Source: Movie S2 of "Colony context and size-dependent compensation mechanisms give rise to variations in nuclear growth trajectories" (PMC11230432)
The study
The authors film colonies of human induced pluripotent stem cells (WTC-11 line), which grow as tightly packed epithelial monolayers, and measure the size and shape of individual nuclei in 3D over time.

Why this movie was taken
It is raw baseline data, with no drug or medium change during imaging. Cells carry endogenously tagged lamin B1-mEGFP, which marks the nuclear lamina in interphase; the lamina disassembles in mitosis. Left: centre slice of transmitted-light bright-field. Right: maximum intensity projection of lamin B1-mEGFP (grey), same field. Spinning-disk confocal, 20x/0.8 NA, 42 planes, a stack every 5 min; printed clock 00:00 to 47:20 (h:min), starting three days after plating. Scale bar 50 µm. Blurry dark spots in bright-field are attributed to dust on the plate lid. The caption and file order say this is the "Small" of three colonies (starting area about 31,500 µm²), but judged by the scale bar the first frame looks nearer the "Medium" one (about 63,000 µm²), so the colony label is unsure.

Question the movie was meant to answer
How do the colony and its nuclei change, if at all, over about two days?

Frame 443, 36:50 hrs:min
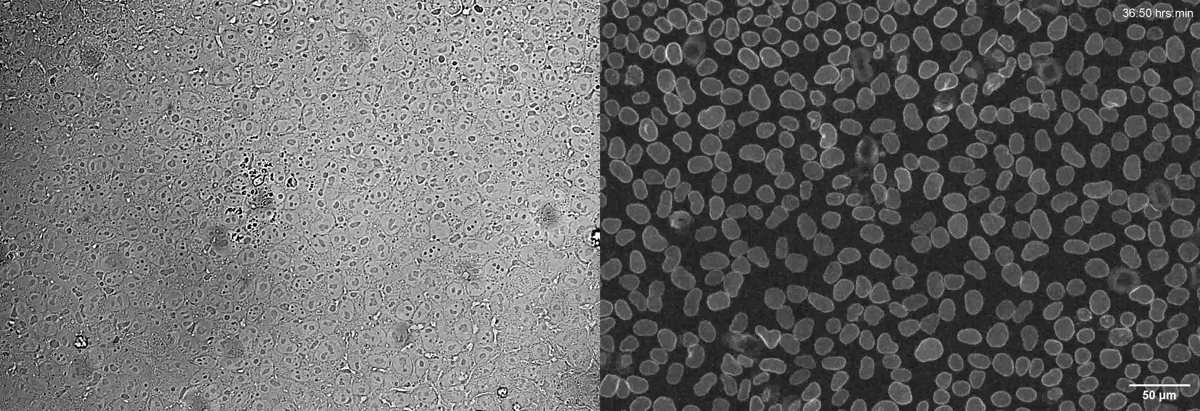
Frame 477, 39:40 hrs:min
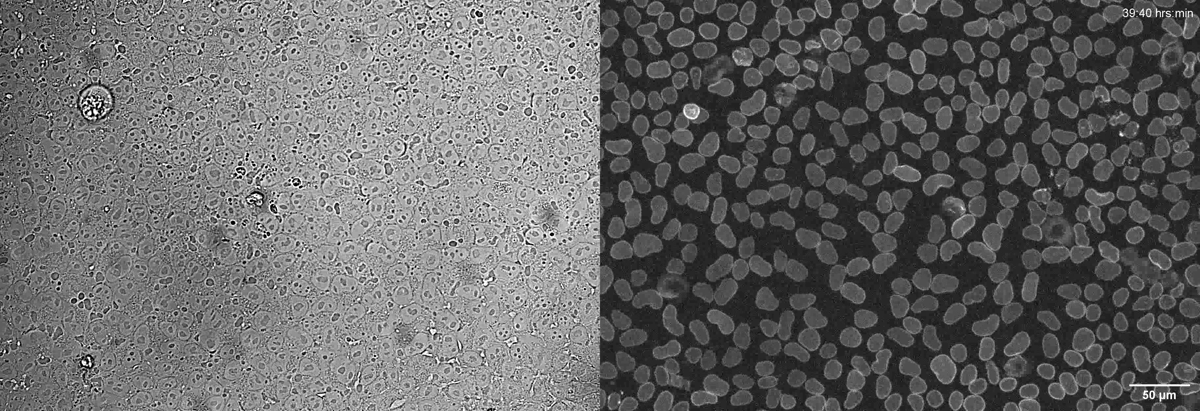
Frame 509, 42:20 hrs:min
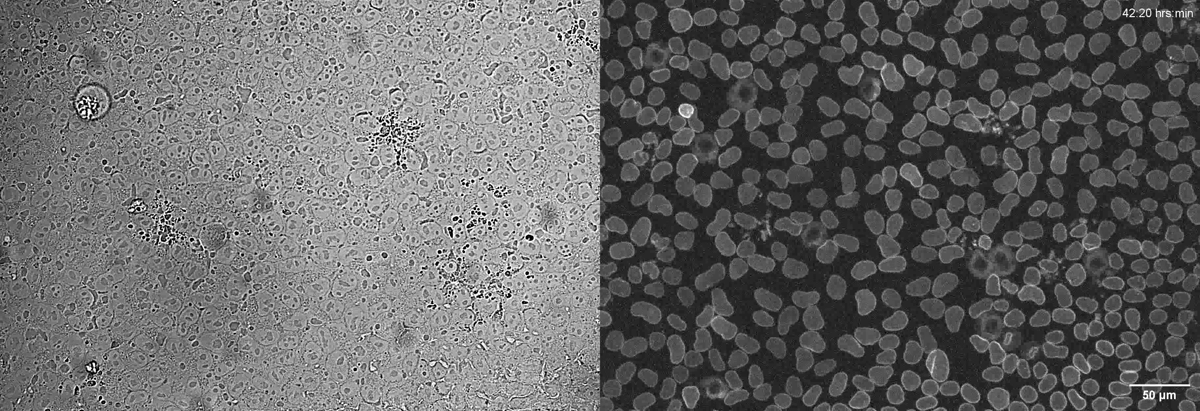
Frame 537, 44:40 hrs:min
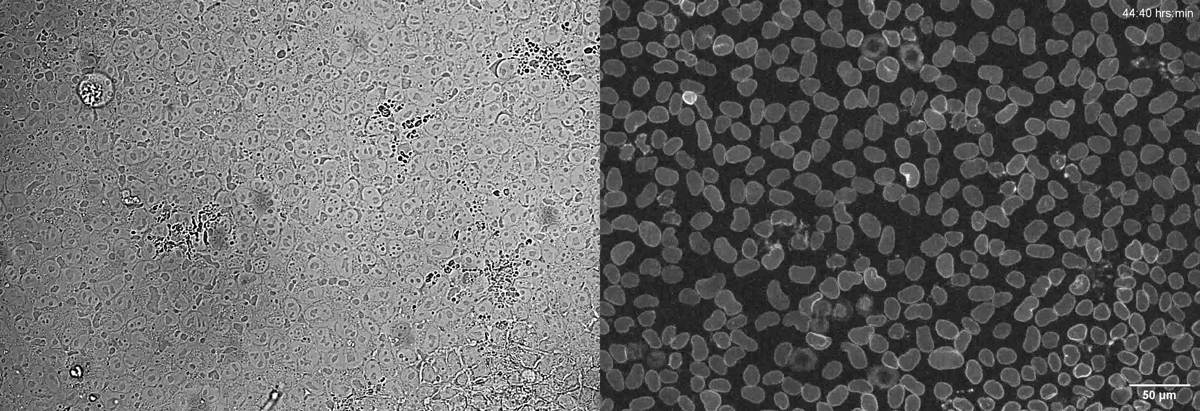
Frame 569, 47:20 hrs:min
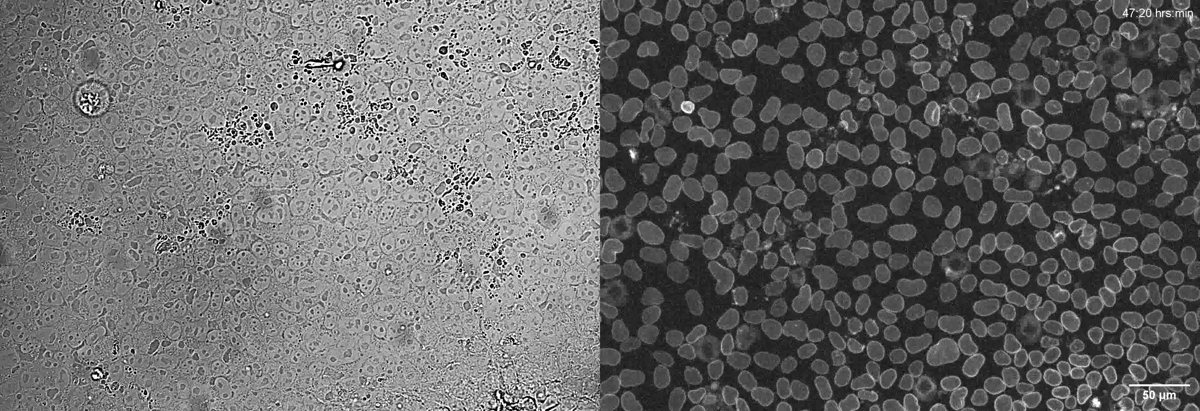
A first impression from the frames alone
One nucleus stays bright and becomes indented for about five hours before dividing. Seen: the nucleus noted as kidney-shaped at 44:40 seems to be the same one that already has a brighter lamin B1 rim than its neighbours at 39:10, 39:40, 40:30, 41:55, 42:20 and 43:15. It sits at almost the same place, becoming brighter and more concave until it crumples at 45:00 and leaves two small nuclei by 46:00. Other cells went from a near-smooth rim to crumpled within about 10-35 minutes (for example 26:50-27:00 and 29:45-30:20). Established: centrosomes and microtubules can indent the envelope before mitosis. Inference: this cell may have spent hours in an extended or stalled G2 or antephase-like state, with extra lamina or a taller, folded nucleus, and then recovered. A similar bright, indented nucleus stands beside debris at 36:30-36:50, so this may be a rare repeated state. Alternatives are squeezing by neighbours or late-cycle lamin accumulation.

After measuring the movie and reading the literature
A lifelong bright nucleus, probably not stalled
One stem-cell nucleus that seemed to brighten and buckle for five hours before dividing had already been unusually bright soon after its birth about 18.6 hours earlier, and it roughly doubled its volume like an ordinary nucleus.

Limits first: there is no cell-cycle marker, the signal is a maximum projection, the main figures were not opened before the call limit, and everything about cause is untested. The claim concerns one nucleus.

Just before mitosis the nuclear lamina is notched and torn. The first reader saw one nucleus that looked bright and bent for about five hours first, and proposed an extended or stalled G2. It is indeed one nucleus throughout, and it divides. It is brighter than 103 of 103 other dividing nuclei.

Following it backward changes the picture. It was born at about frame 315. Two hours later it was already 1.3 times its neighbours and at the 99th percentile; after a dip to 1.1 times at frame 370 it became and stayed bright until division at about 540. Its brightness is therefore a feature of most of its life. The rise over the last seven hours, 1.17-fold, is within the range of other dividers (median 1.09).

The indentation is less settled. Outline solidity shows no trend, but this measure also misses the notch that is plain to the eye at 535-539, so it cannot refute the reader. By eye, a bean shape comes and goes at 504-528 and a bright notch is clear from 533. Late-prophase notching is known. The 'similar' nucleus at 36:30 is another cell, in mitosis by 448.

The authors' Movies S7 and S8 show this same field, so the main movie is the Medium colony and captions S1 and S2 seem swapped. Their colours give growth from about 480 to 900 um3. Height is mostly near that of neighbours, with a few higher readings. At equal height and volume the nucleus is 2.0-3.8 standard deviations too bright at all 20 readings, so height is not the explanation. Against my reading, volume is flat near 760-800 um3 for about four hours (frames 444-492) before rising again, and interphase, about 18.6 h, exceeds the mean growth duration of 14.9 h. A modest pause is thus not excluded; but it would not explain brightness that came many hours earlier.

The mother was also bright, 7th of 484 tracks, but the sister was only 1.09 times its neighbours and mother-daughter correlation over 31 families is not significant. The other raw movie had none among 103 tracks, with about 0.6 expected.

Most likely this is an upper-tail lamin B1 level plus ordinary prophase. Total 3D intensity over the authors' curated lineages would test inheritance.

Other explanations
1. Extended G2 / antephase-like pause, then recovery (about 12%). For: long interphase; the 4 h flat volume stretch at 444-492, overlapping the reported window; brightness still rising; bean shape at 504-528. Against: brightness precedes any G2 by many hours; volume resumes (798 to 902 um3 by 536); its volume percentile rose from 67 to 75 during the flat stretch, so the field as a whole was not out-growing it; the 7 h rise is ordinary. Not excluded.
2. Taller or folded nucleus (about 3% as main cause). For: height above local at 420, 504, 528 and 536-538. Against: near local at most readings; residual remains high.
3. Late-cycle lamin accumulation alone (about 4%). Real in the population (1.09x over 7 h) but cannot explain early brightness.
4. Extra LMNB1 copy, aneuploidy or unequal division (about 6%). For: bright mother; mean x area ratio to sister 1.41 (|log| about 0.345, between the 75th, 0.252, and 90th, 0.498, percentiles). Against: that asymmetry is not extreme; no copy-number data.
5. Squeezing by neighbours or debris: may explain transient outlines (debris nearby at 417-435), not lifelong brightness.
The '36:30-36:50' nucleus is a different cell, bright and indented at about 434-445 and in mitosis by 448; one example, about an hour long.

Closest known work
Nearest opened: PMC11230432 (source). Same: about twofold interphase growth, variable and inherited growth duration, long-growth outliers. Left as new: persistent high lamin B1 brightness in 1 nucleus and its mother; no such analysis in passages read.
PMC10791920 (opened by passages): cites earlier reports of centrosome-mediated envelope invaginations at G2-M. Same: notch before breakdown. Differs: no hours-long bright state in passages read.
Not opened, abstract openings only: PMC7598699 (induced lamin B1 increase, perinuclear actin and migration) and PMC12271079 (model of inherited transcription rates and cell-cycle variation).
Five searches (13, 14, 35, 36, 37) showed no paper on naturally lamin-B1-bright nuclei in stem cell colonies; abstract-level search only.

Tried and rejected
Height as sole cause: rejected. Brightness starting at 471: rejected. Same nucleus at 36:30: rejected. Inconclusive: solidity as an indentation test (misses the visible notch at 535-539); inheritance of brightness (mother-daughter rho 0.29, p 0.11; sisters 0.33, p 0.07; 24 unrelated matched pairs 0.18); granddaughters (57.6 and 46.1 versus frame median 44.6 at 568, so at most 1 of 2 clearly bright, identified by position, and post-mitotic lamin dots inflate it); interphase-length distribution (29 near-full tracks, fragmented). Brightness persists within nuclei generally: early versus late rho 0.43, n=181. My automatic division list missed the focal nucleus, which was aligned by its crumpling peak.

